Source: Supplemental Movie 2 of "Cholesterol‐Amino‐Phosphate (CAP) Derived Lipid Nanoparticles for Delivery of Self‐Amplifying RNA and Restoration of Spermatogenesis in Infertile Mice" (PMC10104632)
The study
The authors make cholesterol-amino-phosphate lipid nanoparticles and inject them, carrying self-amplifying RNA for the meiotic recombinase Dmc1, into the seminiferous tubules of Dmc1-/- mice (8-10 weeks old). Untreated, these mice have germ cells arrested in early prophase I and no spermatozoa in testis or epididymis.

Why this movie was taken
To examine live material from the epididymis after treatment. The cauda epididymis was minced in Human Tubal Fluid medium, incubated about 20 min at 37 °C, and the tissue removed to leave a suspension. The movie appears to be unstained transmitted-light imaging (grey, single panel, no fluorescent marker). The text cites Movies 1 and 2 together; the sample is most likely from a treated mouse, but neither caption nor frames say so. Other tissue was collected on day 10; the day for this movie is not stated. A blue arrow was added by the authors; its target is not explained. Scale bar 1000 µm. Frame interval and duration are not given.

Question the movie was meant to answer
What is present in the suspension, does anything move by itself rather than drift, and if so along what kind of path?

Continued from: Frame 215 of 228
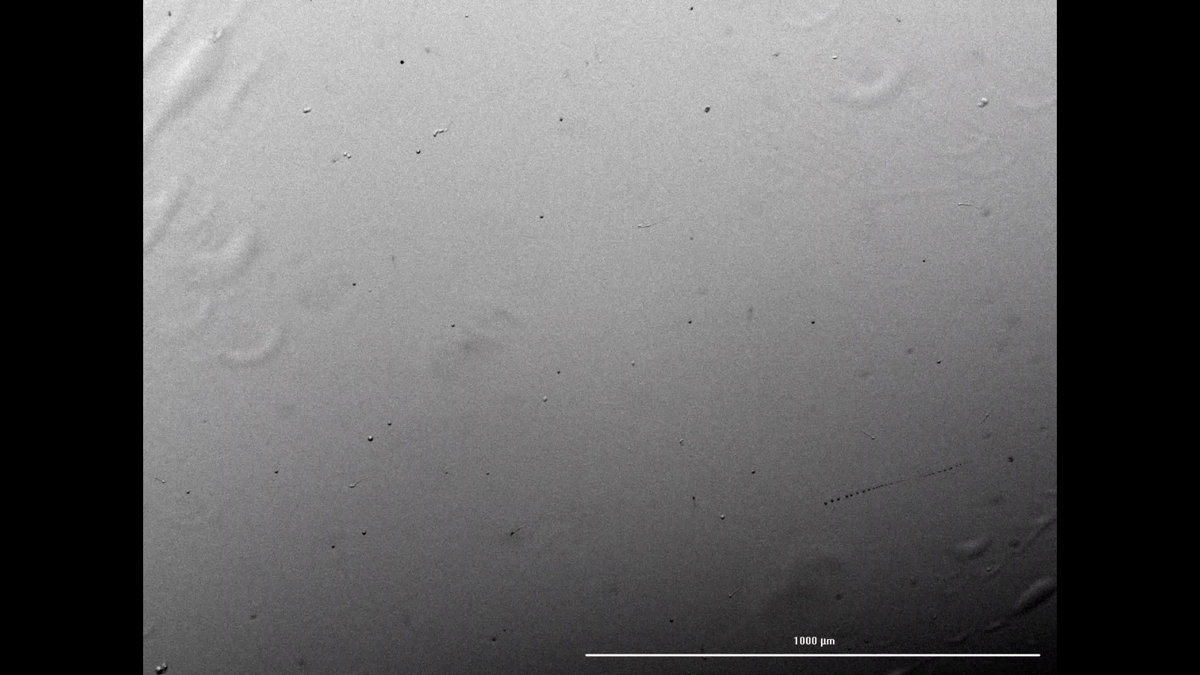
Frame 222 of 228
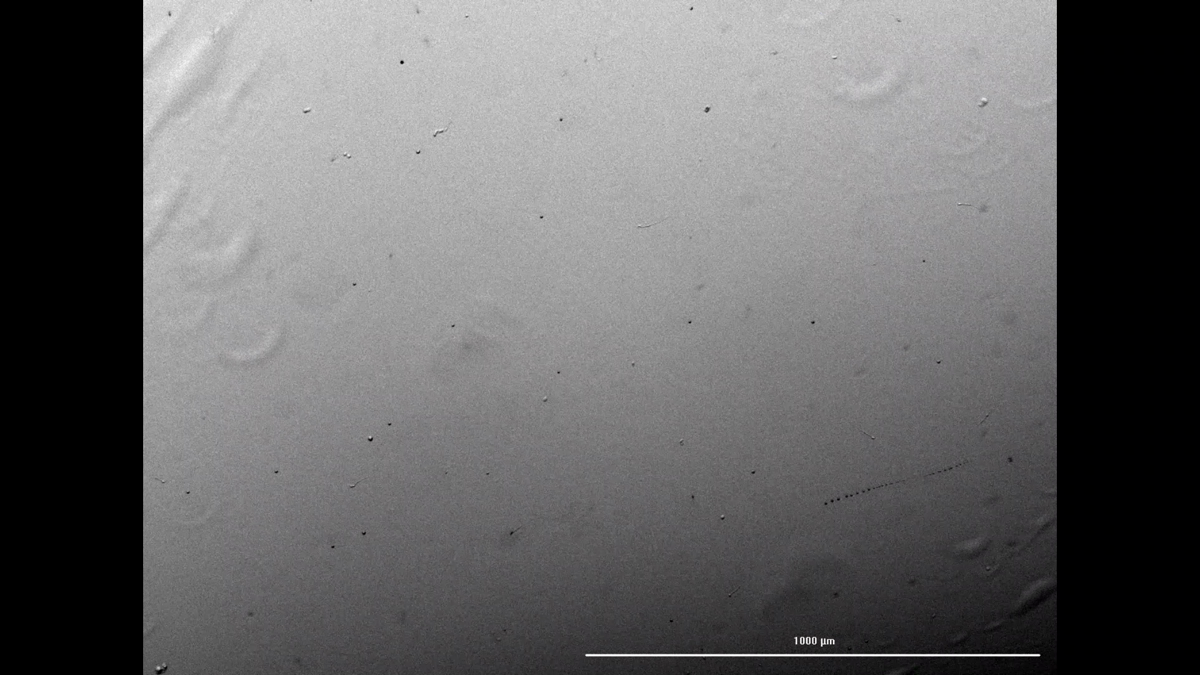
The attached sperm again keep their resolved tail curves, so nothing here shows tethered beating; only the faint distal tails vary in visibility. Fixed curves in a new view fit immotile cells held on the dish better than live flagella, which should be caught at a different phase of the beat each time.

Blurred bodies share a drift of only about 5-10 µm in the one step at the end of the interval. The unmarked, sperm-like body near the upper boundary shifts about 20 µm, more than its neighbours, and swings its visible form to a new tilt, which fits continued swimming. A small oblique body is newly visible beside it at the upper field boundary, but with one view and no clear tail it cannot be called a swimmer. The stillness before the step is again a held image, so beat rate stays unknown.

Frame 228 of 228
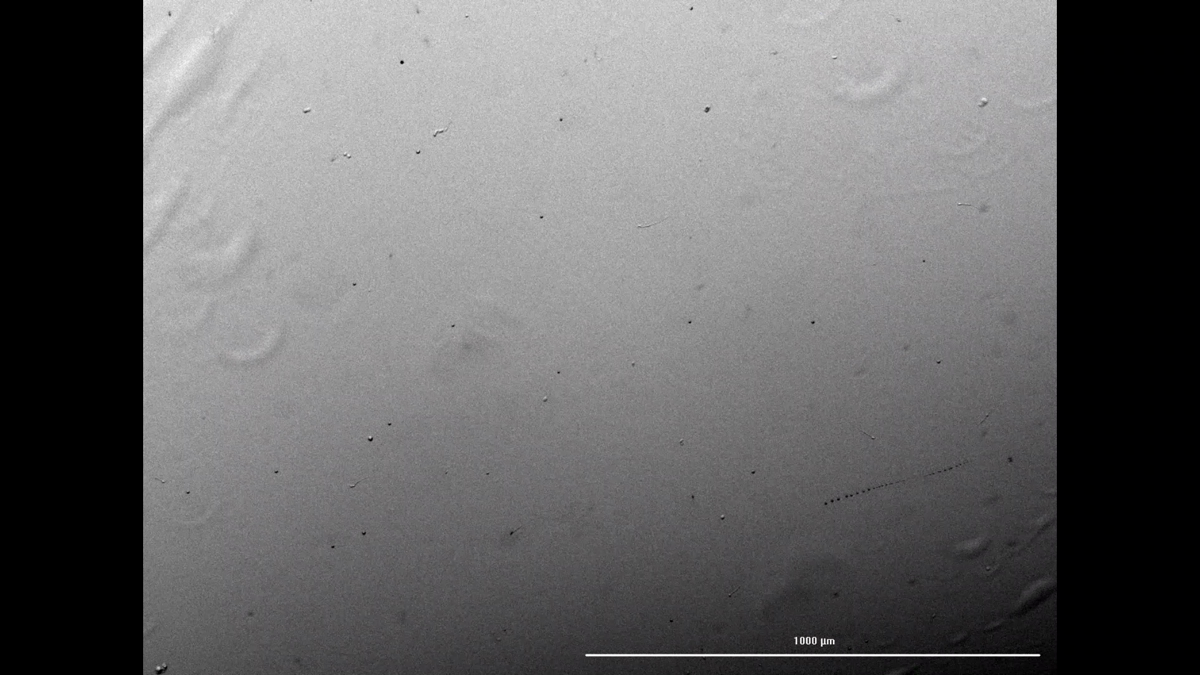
The suspension does not visibly change over these last frames. The blurred drifting bodies, the sperm-like body near the upper boundary and the small oblique body beside it all hold their places. Since drift and swimming have stopped together, this is almost certainly a final held image, and it says nothing about lost motility. The oblique body therefore remains unidentified.

Taken whole, the movie shows a sparse suspension of mostly compact, rounded cells with a few sperm. Two marked sperm travelled head first past slower-drifting neighbours on gently wavering forward paths, and at least one unmarked body moved against the drift. Working, probably dynein-driven flagella explain this best. Several attached sperm kept fixed tail curves throughout and are probably immotile. If the donor was a treated Dmc1 knockout, some germ cells had passed the meiotic block and formed motile sperm, but the movie cannot confirm the donor, nor show the sperm's chromosomes or fertilising ability.

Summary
Mouse sperm swim when axonemal dynein, fuelled by ATP, bends the flagellum. Dmc1-null germ cells normally arrest in meiosis, so this duct should contain none. The suspension is sparse, mostly compact rounded cells with a few sperm. Time is known only by frame number: the movie holds 31 separate views, each repeated for seven or eight frames.

Fluid flow carried loose bodies at frame 9 and largely subsided by frame 23, leaving a slow shared drift. The first marked cell became sperm-like at frame 30, advanced head first by frame 45, and nearly left the field by frame 184, about 560 µm away, while an out-of-focus body drifted roughly 130 µm. The second was recognisable as a sperm by frame 109, travelled about 220 µm by frame 184, and left by frame 207. Both swung their visible tails from side to side while keeping a forward course, probably through alternating flagellar bends and rolling; the first briefly lay almost across its path around frames 97, 148 and 170. An unmarked, blurred body moved about 250 µm mainly against the drift (frames 16-140), and others outran it. Attached sperm kept the same resolved tail curves in all views.

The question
The movie answers partly. The suspension contains a few sperm among rounded cells of unknown type. At least two sperm very probably propel themselves: they lead with the head and outrun drifting neighbours several-fold (first, frames 30-184; second, frames 88-207). The unmarked body moving against the drift is strong further evidence of self-propulsion, although its tail is not resolved; a second unmarked body covered about 250 µm (frames 60-147) and is probably a swimmer too. The marked paths are forward, gently wavering and slightly bending, without circling or sustained sharp turns. The attached sperm show no tethered beating; one only shifted its head end by a few micrometres.

Drift assisted the marked cells, no complete flagellar wave is resolved, and held images rule out speed and beat rate. The movie has no untreated control and does not identify the donor, so it cannot show that Dmc1 RNA produced these sperm.

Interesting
1. Rounded cells outnumber sperm. They could be germ cells shed from tubules where most meiosis still fails, or blood and epithelial cells released by mincing. Their abundance is clear, their identity is not. Staining for DNA content, germ-cell and leukocyte markers, against untreated knockout and wild-type cauda, would tell.

2. Swimming and rigid sperm share the same fluid. In other work, live tethered mouse sperm keep beating [PMC4354980], so the attached ones are probably dead, short of ATP or defective in the flagellum. I am fairly confident they are not beating, not of the reason. Viability dye, ATP measurement and tail ultrastructure beside wild-type sperm would separate these.

3. The marked swimmers look progressive rather than hyperactivated. In other work, rolling lets an asymmetric beat follow a straight mean path, while sperm that do not roll circle [PMC4354980]; recurring yaws and contrast changes here fit rolling. They may also not yet be capacitated. Confidence is low with two cells. High-speed tracking at 20 and 90 minutes in capacitating medium would test this.

4. Timing matters. From meiosis, spermiogenesis takes about two weeks and epididymal maturation about one, and motile epididymal sperm within 10 days have been judged not physiologically possible on that ground [PMC12557808]; in another meiotic-arrest model treated with mRNA, epididymal sperm appeared only by day 28 [PMC13088321]. If this sample were from day 10, contamination, residual spermatogenesis or mistaken donor identity would need excluding. Genotyping single sperm and sampling weekly would test this.

